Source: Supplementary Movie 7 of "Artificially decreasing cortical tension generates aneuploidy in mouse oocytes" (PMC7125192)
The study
The authors express constructs that lower cortical tension in mouse oocytes and examine meiosis I. In one set of experiments they use a laser to cut the cytoplasmic F-actin network between a spindle pole and the nearest cortex, then film the chromosomes for 1 min to test whether forces act on them.

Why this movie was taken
It is the no-ablation comparison for those laser experiments. It shows one control oocyte (no tension-lowering construct, no laser cut) 6 h 30 min after nuclear envelope breakdown, in meiosis I. Histone(H2B)-GFP labels chromosomes and EB3-GFP, a microtubule plus-end marker used at very low dose in the related ablation movies, labels the spindle; both are in the same grey channel. Single panel, live spinning-disk imaging, probably one focal plane as in the ablation movies. Four frames, 20 s apart, covering 1 min; no clock is printed. Scale bar 10 µm.

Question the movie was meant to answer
Without a laser cut, does the arrangement of the chromosomes, including the width of the region they occupy, change over one minute, and if so how?

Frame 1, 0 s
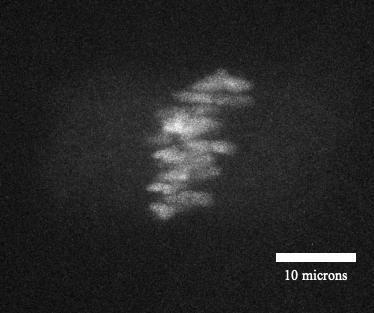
This mouse oocyte is in meiosis I, when 20 bivalents, each a pair of homologous chromosomes joined by chiasmata, are held on a spindle built without centrosomes. Kinetochore microtubules pull the homologs toward opposite poles while chiasmata and arm cohesion resist, so bivalents stretch along the spindle axis. From other work, a cytoplasmic F-actin network, including a cage around the spindle, anchors the spindle to the cortex, and myosin II pulling at the poles helps move it off-centre (PMC8077531). The study asks whether that network also transmits force to the chromosomes. This uncut oocyte gives the baseline: how much the chromosomes rearrange in a minute on their own.

The bivalents now lie side by side in a band across the middle of the spindle, as in late prometaphase or metaphase I. Faint EB3-GFP haze outlines a blunt, barrel-shaped spindle about 35 µm long, although the pole ends are too dim to resolve. H2B-GFP shows elongated bivalents nearly all parallel to its long axis, consistent with bipolar attachment under tension. The band is about 19 µm long and 13 µm wide along the spindle axis. Alignment is loose: a group at one end sits 2 to 4 µm off the spindle's middle toward one pole, and the bivalents at the other end lie 2 to 3.5 µm toward the opposite pole. No separated homolog sets are visible, so anaphase has apparently not begun. Overlapping bivalents in a probable single plane cannot be counted reliably.

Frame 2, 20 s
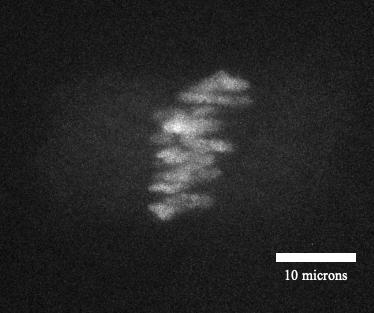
The bivalents hold their arrangement over these 20 s, as expected if the pulls on paired homologs stay nearly balanced while chiasmata keep them joined. Almost every H2B-GFP body can be matched to its earlier position, still elongated along the spindle axis, and the group displaced toward one pole has not rejoined the band. Some bivalent ends on both sides sit a few tenths of a micrometre farther inward, and one in the displaced group a little over half a micrometre. The chromosome region is therefore about 13 µm wide, some 0.4 µm less than before. That change is smaller than the roughly 1 µm blur of the edges, and the average bivalent span along the axis hardly changes, so one interval does not establish narrowing.

Small local changes, such as two neighbouring bivalents near the opposite end overlapping more, and a mid-band bivalent closing part of its gap to the brightest cluster, could reflect microtubule-driven jostling or slight tilting through the focal plane. A faint body at the band's edge also dims, which favours some movement in depth. No homologs separate. So far, the uncut oocyte shows at most submicrometre rearrangement, with no collective movement toward either pole.

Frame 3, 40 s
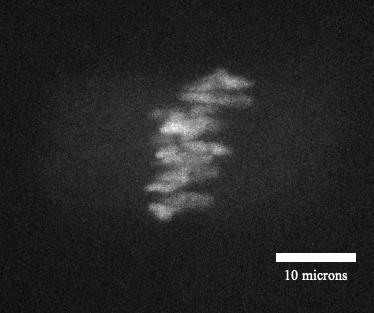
The bivalents keep their overall arrangement while individual ends move in mixed directions, which weakens any idea of steady narrowing: some of the earlier inward shifts reverse and others go on. The plainest change is in mid-band, where one bivalent's end swings about 0.4 µm sideways, away from the brightest cluster, and draws in slightly, so a clear gap opens beside that cluster. By contrast, one bivalent near the far end of the band and the outermost one of the displaced group each reach about half a micrometre farther outward, toward opposite poles. The chromosome region is again about 13.5 µm wide, mainly because of these two outlying bivalents.

Such uncoordinated movement fits kinetochore microtubules growing and shortening independently on each bivalent, with chiasmata still holding homologs together. Plate and spindle shift together by only about 0.2 µm, so the plate does not move relative to the spindle. Near the far end, one bivalent's inner part now lies against its neighbour and the two look like one slanted body, although their outer ends stay distinct, and a darker gap separates them from the next bivalent. A faint end beside the brightest cluster brightens, so some of this is probably tilting or movement through the focal plane. The displaced group stays out of line, and no homologs separate.

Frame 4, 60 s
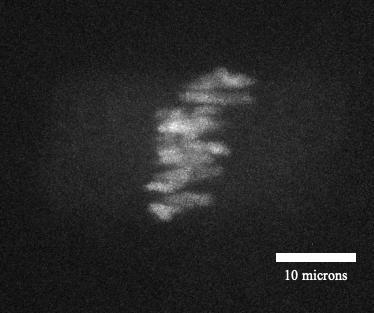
The bivalents stay in place through the last interval, so this uncut oocyte ends the minute in nearly the arrangement it began with. Individual ends still shift by up to about half a micrometre in mixed directions. The outermost bivalent of the displaced group pivots away from its neighbour and reaches a little farther toward its pole, opening a gap between the two. The brightest cluster and a dim bivalent below mid-band extend slightly toward opposite poles, while a neighbouring mid-band end draws in. The faint end beside the brightest cluster dims again and blends into it, perhaps by tilting through focus. The displaced group remains out of line, and no homologs separate.

The chromosome region is still about 13 to 14 µm wide. It has not narrowed over the minute. The few tenths of a micrometre of apparent widening come from the outermost bivalents and are smaller than the edge blur, while the average bivalent span stays near 7 µm, so the plate as a whole has not spread. This fits opposing kinetochore pulls near balance, with independent microtubule dynamics probably jostling each bivalent. A steady actin-borne force could be part of that balance and would not show here. After a cut, coordinated displacement clearly larger than this submicrometre jostling would suggest lost force, though this is one oocyte, probably in one plane.

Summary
In meiosis I, kinetochore microtubules pull the two homologs of each bivalent toward opposite poles, while chiasmata and arm cohesion hold them together. Cytoplasmic F-actin may add force, but this movie does not label it. At 0 s, H2B-GFP shows elongated, mostly parallel bivalents in a loose band about 19 µm long, midway along a spindle that EB3-GFP faintly outlines at about 35 µm. A group at one end is displaced toward one pole, and the bivalents at the other end toward the opposite pole. By 20 s, some ends have drawn in by a few tenths of a micrometre or slightly more. By 40 s, outlying ends reach outward, a mid-band bivalent swings away from the brightest cluster, and two bivalents near the far end come to look like one slanted body, which persists at 60 s. By 60 s the outermost bivalent of the displaced group has pivoted away from its neighbour. The displaced group stays out of line, and no homologs separate. This fits opposing pulls near balance, with microtubule dynamics probably jostling individual bivalents. The mixed movements argue against a collective shift toward either pole, although tilting through focus contributes to some of them.

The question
Without a cut, the chromosomes largely keep their arrangement for one minute. The region's full width is about 13.4 µm at 0 s, 13.0 at 20 s, 13.6 at 40 s and 13.9 at 60 s. The absolute values depend on where the edge is drawn, and the net change ranges from none to about 0.7 µm of widening, less than the edge blur. It does not narrow overall. The outermost bivalents set this width. The average bivalent span along the spindle axis stays at about 6.8 to 7.1 µm. Individual ends shift by up to just under 1 µm in mixed directions, seen best by comparing 0 s with 60 s. By contrast, in the laser-cut control oocyte of Supplementary Movie 4, the region narrows at every frame, from about 12.4 to 9.9 µm, so a change of that size would have been evident here. The movie answers clearly for the overall arrangement in this oocyte, but only partly for small width changes: it has four frames, probably one plane, and dim poles. It cannot by itself show whether actin exerts force.

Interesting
First, one mid-band bivalent end draws in by roughly 0.7 µm over the minute and swings sideways while staying bright, as outermost ends extend. This could mean bivalents change position or stretch independently; confidence is moderate for the movement, low for its cause. An apparent retreat on the other side of mid-band is weaker evidence, because the faint body there loses nearly half its signal and probably leaves focus. Tracking labelled kinetochore pairs in fast 3D would test it.

Second, the displaced group persists throughout. It might be late-aligning bivalents, or the whole plate may be skewed relative to the spindle. The far end leans toward the opposite pole, which favours skew, but the group is set off from a fairly straight mid-band by an abrupt step of about 2 to 3 µm, which favours separate late-aligning bivalents. The offset is clear, its cause uncertain. Brighter spindle labelling and filming to anaphase would distinguish these and show whether alignment follows.

Third, the two bivalents that look joined by 40 s stay so at 60 s. They could share a microtubule bundle or touch along their arms, but their outer ends remain distinct and simple overlap in projection is likelier; confidence in a physical link is low. 3D super-resolution of chromosomes and microtubules would test it, as would seeing whether the pair moves together.

